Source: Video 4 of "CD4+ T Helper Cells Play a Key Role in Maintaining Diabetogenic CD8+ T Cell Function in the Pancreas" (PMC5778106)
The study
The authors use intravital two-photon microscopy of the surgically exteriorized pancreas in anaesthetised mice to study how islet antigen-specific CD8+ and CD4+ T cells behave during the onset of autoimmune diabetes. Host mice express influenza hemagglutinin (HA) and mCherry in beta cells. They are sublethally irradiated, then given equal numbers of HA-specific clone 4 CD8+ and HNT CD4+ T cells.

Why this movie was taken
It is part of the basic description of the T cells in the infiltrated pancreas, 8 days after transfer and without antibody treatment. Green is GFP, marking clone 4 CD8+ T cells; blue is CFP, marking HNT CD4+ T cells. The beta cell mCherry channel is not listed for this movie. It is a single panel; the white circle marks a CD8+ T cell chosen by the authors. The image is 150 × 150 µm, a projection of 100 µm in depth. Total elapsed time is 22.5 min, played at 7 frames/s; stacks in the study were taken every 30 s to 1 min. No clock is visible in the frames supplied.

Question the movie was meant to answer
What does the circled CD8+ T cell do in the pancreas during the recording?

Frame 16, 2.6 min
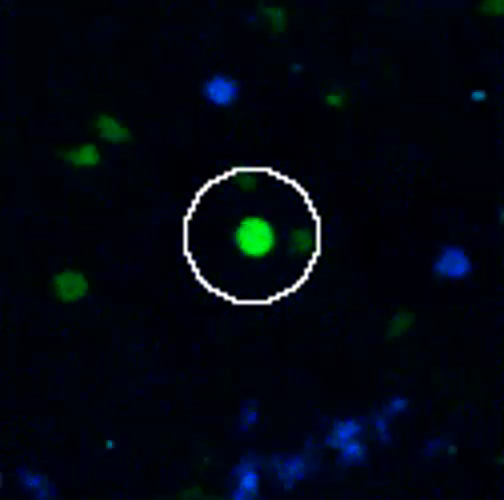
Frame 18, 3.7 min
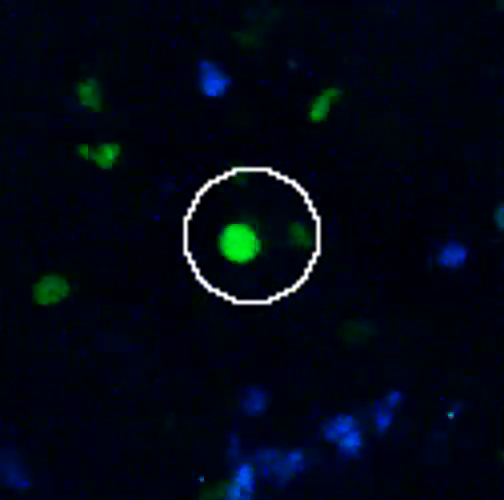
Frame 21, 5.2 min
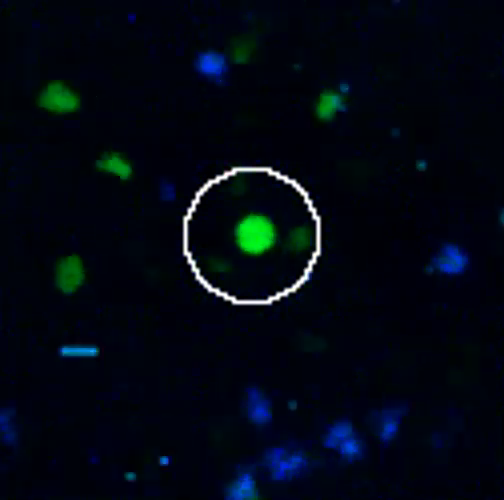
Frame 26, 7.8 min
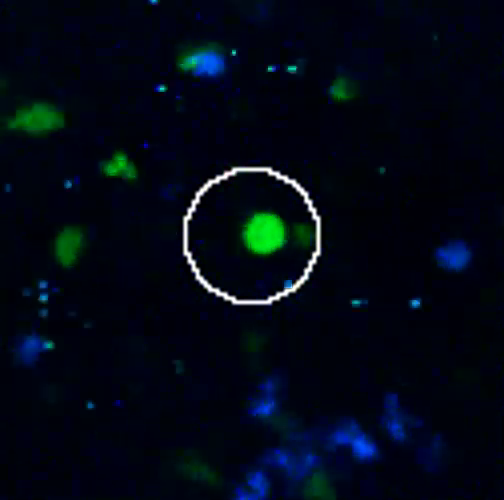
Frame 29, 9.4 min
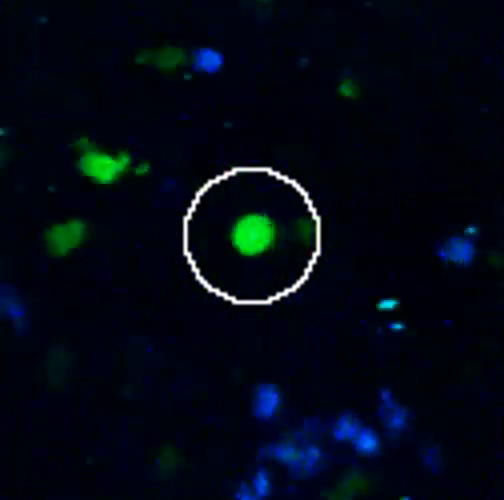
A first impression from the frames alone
Possible CD8+ hotspot: several CD8+ cells arrive at or linger at one small site. Seen: two CD8+ cells converge in this region near 2-3 min, one stays and becomes lobed, the bright crawler dwells there at 9.4-11.5, and the formerly round CD8+ cell moves in by 13-14 min. Overlapping CD8+ bodies remain there until about 20 min and a dim elongated one leaves at 15.7-16.2. A small, nearly static CD4+ body lies close by. Inference: an unlabelled feature such as HA-bearing beta cells, an antigen-presenting cell, a chemokine source or a vessel exit could hold or draw them. The beta-cell channel is not shown, so this is untested.

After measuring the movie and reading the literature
Several killer T cells pass one parked cell
In one movie of a living mouse pancreas, one killer T cell parked at a spot for about 20 minutes and four others passed or joined it, but only two of the four slowed there and the crowding is not clearly more than chance would give.

What could not be tested comes first: no antigen-presenting cell, vessel, beta-cell or depth information exists in this movie, so the proposed cause is open.

The first reader saw several CD8+ cells gather at a site left of the circled dividing cell. That description holds. A lobed CD8+ cell crawls in from the left, stops around 2.6 min and stays within 10 µm of one point for about 20 min. One cell passes early without slowing. A bright crawler arrives at about 9 min, overlaps the parked cell, slows to 2-6 µm/min and leaves at 11-22 µm/min. A formerly round cell drifts up and joins at 13-14 min. A dim cell the first reader did not list comes in from the left and probably is the one leaving at 15-17 min. Another body separates near 20 min and one is left. Total green signal rises and returns to the one-cell value. Landmarks are stable.

In counts: 5 of 21 tracks come within 10 µm of the point, and 2 of the 4 passers slow. One of five parked cells receives three visitors.

Is it a hotspot? Random rotation of the same tracks gives a point with five tracks within 10 µm in 30-50% of trials; P is 0.04-0.15 at 7 µm and 0.8-0.9 at 14 µm. Two planted visitors drop P to 0.008 or below, so the test can see a hotspot. Asked instead whether a parked cell would get this many visitors, P is 0.003-0.05, and under 0.01 for contact time. That question followed the choice of site, depends on hand-linked overlaps, and the contact time is mostly one cell. The image is a 100 µm projection and the crawler roughly doubles in brightness, so touching is not shown.

No other movie gives a verified repeat. The automatic search finds at most two visitors per parked cell in the no-islet movie, and an earlier run there fell below its null, but the method misses the parked cell here.

The paper uses this movie only to show division. It reports over 40% of these cells touching antigen-presenting cells in fixed tissue. The same group's next paper shows guided movement along vessels and fibres; four of five tracks here use one left-hand corridor, which fits. I put chance at 0.45, an ordinary shared path or antigen-presenting cell at 0.43, and the rest on other causes. The sequence is real; the hotspot is unproven.

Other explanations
1. Chance crossings plus one parked cell (about 0.45). For: the random-rotation null gives a best point of 4.3-4.6 tracks at 10 µm against 5 seen (P=0.30, 0.50); frames with three cells within 12 µm: 5, null P=0.085 and 0.20. The test is not blind: two planted visitors give P of 0.008 or less. Against: the conditional test in a check and P=0.04-0.06 in one null at 7 µm.
2. Projection overlap at different depths (can hold with any cause; about 0.3 that C never touched L). For: 100 µm projection, C's brightness change. Against: C slows just after the overlap.
3. Beta cell or islet edge (about 0.04). Red not shown; mobile-cell speeds here, mostly 5-12 µm/min, are like the paper's exocrine cells.
4. Chemokine attraction by the parked cell (about 0.04). For: R heads roughly to the site. Against: C and D arrive by the existing corridor and all visitors leave or part by the end.
5. Vessel exit (about 0.04). Against: no cell appears from nothing; all arrive crawling.

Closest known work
Nearest: PMC5990596 (opened, passages): same group and model; T cells in exocrine pancreas move along vessels and matrix fibres, with APCs accumulating at infiltration sites. It covers shared corridors. Left as new: only the live sequence of one parked CD8+ cell with three later visitors, n=1 site.
PMC5778106 (source, opened): CD8+ arrest and APC contacts; no repeated live visits to one site described.
PMC3009738 (opened, passages): pancreatic dendritic cells near-static, dense clusters at diabetes induction; no visit counts in the passages.
PMC6365440 (opened, passages): NOD islets, T cells arrest in vessels beside CD11c+ cells; differs in place.
PMC7669268 (opened, passages): cytotoxic T cells recruit each other by CCL3/CCL4 at tumour masses; mass accumulation, not 3-4 cells in 20 min.
PMC10858872 (abstract only): CD4+ and CD8+ effectors cluster with type-1 dendritic cells in liver.

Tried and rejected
Drift rejected. Cyan detector dashes masked; they do not make the green bodies. Two random-track nulls at three radii with planted positive controls: mostly not significant. Parked-cell visitor counts in S1, S2, S5: a first S5 run gave fewer visits than its null (0.045 vs 0.187), against a general tendency to gather, though merging of touching cells biases it low; the same pipeline run on S4 failed to find L, so the comparison is not used. L as the only contact site rejected: C also touches the dividing cell and passes the right-hand CD4+ body.

